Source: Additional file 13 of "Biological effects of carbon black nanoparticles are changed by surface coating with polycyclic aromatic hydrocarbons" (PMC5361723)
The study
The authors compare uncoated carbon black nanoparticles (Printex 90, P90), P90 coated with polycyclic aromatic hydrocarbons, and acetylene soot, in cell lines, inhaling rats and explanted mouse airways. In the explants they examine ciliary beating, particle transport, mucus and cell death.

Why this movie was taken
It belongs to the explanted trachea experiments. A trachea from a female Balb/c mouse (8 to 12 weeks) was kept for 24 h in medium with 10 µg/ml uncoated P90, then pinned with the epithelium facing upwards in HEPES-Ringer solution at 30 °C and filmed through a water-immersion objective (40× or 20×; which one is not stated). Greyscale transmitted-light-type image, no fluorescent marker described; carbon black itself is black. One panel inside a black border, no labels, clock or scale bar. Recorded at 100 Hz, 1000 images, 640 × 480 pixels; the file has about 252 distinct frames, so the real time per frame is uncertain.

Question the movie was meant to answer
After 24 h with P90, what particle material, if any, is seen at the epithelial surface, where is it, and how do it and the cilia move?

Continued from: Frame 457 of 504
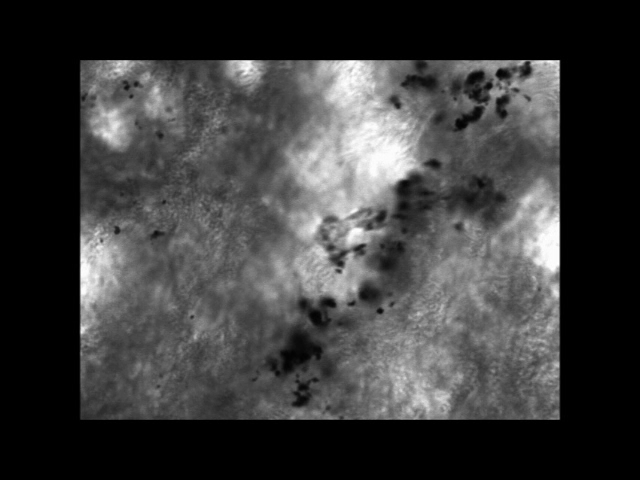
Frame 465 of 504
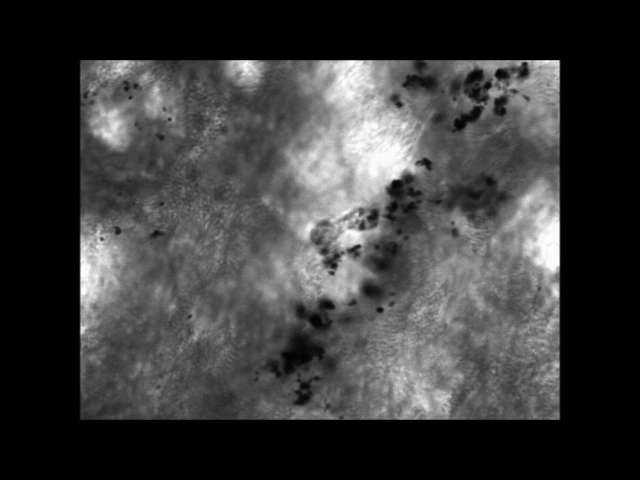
The carbon repeats its swing and returns again without clearance. The upper band and granular cluster stay out briefly, return from the blurred patch and pause, then go out again. This time the cluster's lower clumps reach their limit after the band and stay out longer, so by the end the band is inward while they are still part-way out: the two are slipping out of step once more.

The small round particle is outermost while the band and cluster are inward. Neighbouring carbon is therefore driven on separate schedules, probably by patches of cilia with different beats, rather than pulled along as one strand.

The pivoting particle comes upright near the band when the band is inward, beside distinct comb-like streaks. Over many beats, however, it and these streaks share one apparent rhythm that differs from the band's, so such coincidences are passing, and the cilia beside it are its likely drive. Some distant specks barely move, so explant sliding remains unlikely.

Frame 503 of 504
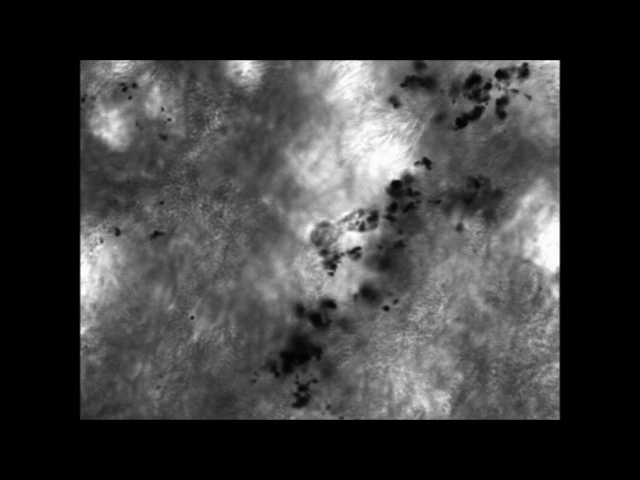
The epithelium ends the movie with its carbon still held and still beating. The upper band swings toward the blurred patch and back eight more times, with no loss of reach, and the granular cluster about six times over a similar distance. At the very end the small round particle and the cluster's lower clumps are out while the upper band is inward. These separate schedules fit local patches of cilia that carry attached carbon, or push it through soft mucus, rather than one pull along a strand.

Two pieces have not simply returned. The blurred patch now lies nearer the band than at the start by about the width of one swing, and the pivoting particle has shifted a similar distance, so weakly held carbon has crept a little. The pivoting particle keeps tipping beside comb-like streaks that still change, so beating persists. The clumps of the dense group shift only slightly.

Over the filmed period, then, the cilia are active, most likely as the drive of this carbon, but do not clear these agglomerates. Without an untreated explant here, the movie cannot show whether P90 impaired clearance.

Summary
Ciliated cells of the trachea normally push mucus and trapped particles along the airway. Here, after 24 h with P90, carbon agglomerates remain at or near the epithelium throughout, swinging back and forth without being carried off. The upper band swings out and back about 120 times in the 504 frames and the granular cluster about 90 times, with constant reach. Because these rhythms differ, the two pass in and out of step: they swing out together at frames 285, 359, 375 and 439, and part in between. The cluster bends because its lower clumps follow one rhythm and its upper edge partly the band's. The lowest clumps barely move. The blurred patch beside the band shifts toward it around frames 140–160 and again later, and a small particle comes away from its edge and then tips in place. The file undersamples the beat at slightly uneven intervals, so these counts are apparent and I give no frequency and no order of movement within a swing.

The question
The movie answers partly. Large black agglomerates, presumably P90, form a broken band with neighbouring groups and scattered specks, at several heights at or near the surface (frames 1, 249, 503). They move rhythmically about nearly fixed positions; only the blurred patch and the particle beside it creep, by about one swing. Regular motion of fixed reach, and streaks that flicker beside the carbon, show active cilia as the most likely drive. The simplest reading is carbon attached to cilia or to a film lying on them; the authors' companion movie at 30 µg/ml is captioned as agglomerates bound to cilia. A soft mucus hold is also possible, but no strand is visible. True beat frequency and stroke direction cannot be read from this file. Without an untreated explant, the movie cannot show whether P90 impaired the cilia or clearance.

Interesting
1. Band, cluster and round particle keep different rhythms within a short distance (compare 359 with 363–370). This is well supported, although the file changes the apparent rates. Local patches of cilia may beat differently, or carbon load may slow some of them. The original 100 Hz images, compared with bare and untreated cilia, would tell.

2. Is the carbon on the cilia or in mucus? In cystic fibrosis pigs, elastic strands let particles travel far before they recoil (PMC9060506); here the motion reverses again and again without any long advance, which favours attachment to cilia, with moderate confidence. Mucin labelling and gentle mucolytic treatment while filming could test this.

3. The small particle below the blurred patch tips at the same apparent rhythm as the comb-like streaks beside it, and not at the band's. This is good evidence that those streaks are cilia pushing it. The granular cluster with its clear body could be a shed cell, a macrophage or debris; membrane, nuclear and viability markers would help.

